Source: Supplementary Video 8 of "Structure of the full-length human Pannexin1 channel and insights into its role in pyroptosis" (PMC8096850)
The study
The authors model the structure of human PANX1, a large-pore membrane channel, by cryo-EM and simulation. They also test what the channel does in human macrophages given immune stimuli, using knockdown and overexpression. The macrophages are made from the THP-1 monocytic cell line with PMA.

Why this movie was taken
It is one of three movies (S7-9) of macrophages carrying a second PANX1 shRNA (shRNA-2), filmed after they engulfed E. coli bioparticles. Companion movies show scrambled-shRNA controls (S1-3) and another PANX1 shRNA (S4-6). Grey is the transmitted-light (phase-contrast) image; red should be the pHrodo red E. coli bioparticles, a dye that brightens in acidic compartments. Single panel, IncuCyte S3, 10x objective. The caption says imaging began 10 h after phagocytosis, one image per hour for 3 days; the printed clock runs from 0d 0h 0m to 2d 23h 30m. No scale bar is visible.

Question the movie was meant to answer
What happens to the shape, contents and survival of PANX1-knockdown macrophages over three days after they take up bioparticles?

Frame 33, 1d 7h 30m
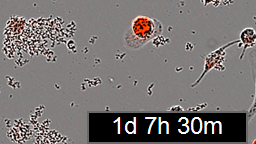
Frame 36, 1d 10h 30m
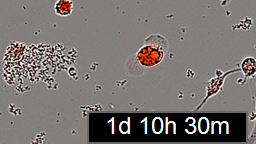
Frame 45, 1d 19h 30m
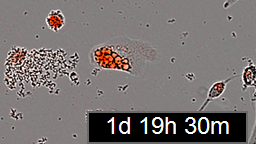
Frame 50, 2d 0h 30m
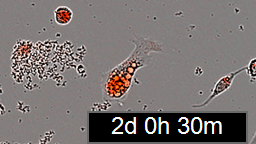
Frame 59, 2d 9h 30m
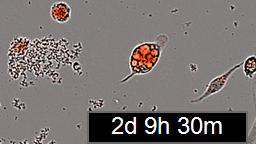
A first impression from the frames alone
The loaded macrophage makes a roughly 30 h looping excursion and returns almost to its starting place, as if tethered. Seen: relative to two landmarks, the body's centre at 2d 8h30 to 2d 10h30 lies within about a fifth of a cell diameter of its place at 1d 3h30. In between it moved more than one diameter away, toward and then along the carpet. The faintly pHrodo-positive trailing sheet stayed nearly fixed just outside the original cell edge, and the body swept an arc around it. Inference: this was tethered exploration, not free migration. The rear adhesion was never released, and actomyosin later reeled the body back. The earlier notes describe the legs but not the return. Failed rear release could come from the heavy load, from knockdown or from chance.

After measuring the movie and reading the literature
Overloaded macrophage loops around and comes back
One macrophage stuffed with bacterial particles stretched more than its own width away while still covering part of its first resting place, swung round in a loop for about 30 hours, and passed back over its starting point.

What could not be tested comes first: no adhesion or force readout exists, and no live loaded control cell was available, so a tether, the load or PANX1 knockdown cannot be shown to be the cause.

In 1 cell of this movie the loop is real. A macrophage packed with pHrodo-labelled particles lies rounded for a day, then spreads and moves. The field jumps by 20-30 pixels, so I registered it on the particle carpet; a separate clump agreed within one pixel at the start and end. The loaded body moved 38.5 pixels, about 1.4 diameters, by frame 47, and was 0.8, 1.9 and 3.6 pixels from its start at frames 58-60. Other start frames give the same answer.

The tether is half right. The cell always covered at least 41% of its original footprint, with zero in an empty control spot, and from frame 42 the body was stretched from and pivoted about a lobe at the upper-right edge. It was extended rather than migrating away, which makes a return less surprising. But the sheet was not one fixed anchor: the part in the old footprint withdrew at frames 42-46, the outer lobe shrank during the return, and a new process on the opposite side became a tail. The body did not stop at the start and was still moving at frame 61, before a disturbance displaced debris and the cell rounded. I infer delayed rear release followed by a swap of front and rear.

Two further tests went against a special tether. A walk model keeping the order of steps returned within 0.2 diameter in 6-20% of runs, more than the 5.5-6% of my first model; return within two pixels occurred in 1.3-3.7%. And of 11 tracked red cells, 5 travelled at least one diameter and 4 of these 5 came back near some earlier position, though two of the four are weak. The exact loop was seen in 0 of 5 other movies; one S6 cell made a straight out-and-back trip with processes at both ends. S7 and S4 loaded cells hardly moved. The S1 control's large loaded cell had died early.

The paper plots expression, survival, pHrodo signal and cell size, not motility. The nearest opened paper is PMC5436877, on competing lamellipodia that exchange front and rear; PMC4848558 and PMC4819607 cover poor tail retraction and low displacement of laden macrophages. What is left is one example in a loaded macrophage.

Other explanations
1. Chance return of a persistent walk (about 22%). The first bootstrap gave return within 2 px in 1.2-1.4% and within 0.2 diameter in 5.5-6%. A fairer one that keeps runs of 4-12 steps in order raised these to 1.3-3.7% and 6-20%. This weakens the tether claim, since the cell was picked after the fact. Ending within 6.6 px stays at 1-2%.
2. Strict tether that never releases and restores the start (about 12%). For: persistent lobe, pivoting. Against: footprint sheet withdrew, outer spot fell to 16%, body overshot.
3. Steering by carpet debris (about 3%). Outbound leg goes toward and along it; no visible uptake.
4. Stage drift or splicing: excluded for f29-61.
5. Cause by PANX1 knockdown or heavy load: untested, 0 usable control cells. S7 top (0.4 diameter) and S4 giant (0.57) loaded cells hardly moved; S9 vacuole cell reached only about 1.0.

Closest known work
Nearest opened: PMC5436877 (passages): melanoma cells on post arrays are persistent, random or oscillatory with competing lamellipodia. Same: front and rear exchange while attached. Differs: cell type, substrate, repeated oscillation. Left as new: only one example in one particle-loaded macrophage, as a loop.
PMC4848558 (passages): Rho-deficient macrophages retract tails and lamellae poorly; ROCK/myosin inhibition lengthens trailing ends in adherent monocytes. No return described in the passages read.
PMC9630475 (passages): H. pylori-infected neutrophils fail to retract the uropod and elongate; gradient, live bacteria.
PMC4819607 (passages): vacuolated macrophages are displaced less (36 against 131 micrometres in 13 h) but still extend pseudopods; bead-laden macrophages also migrate poorly; fish, no tethered loop.
Abstract only: PMC7153896, back-and-forth motion on microlanes; PMC7865282, PANX1 loss or inhibition speeds fibroblast migration.

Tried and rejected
Phase correlation on the carpet was unreliable and replaced by template matching. A first clump template scored poorly; a lower-left template locked onto the clock box. First footprint mask spilled into debris; the repeat still bridges to debris in some frames, notably f49-51 and f53, so only fixed-spot coverage is used. Chained registration used for the other movies differs by up to 3 px from the carpet. In a check my script printed wrong end frames for the closest returns (offset counted from the track start, not the chosen start), so only its distances are used. S6 elongated positions at f21 and f23-24 merge with a neighbour; the excursion at f22, unmerged, is still 35 px.

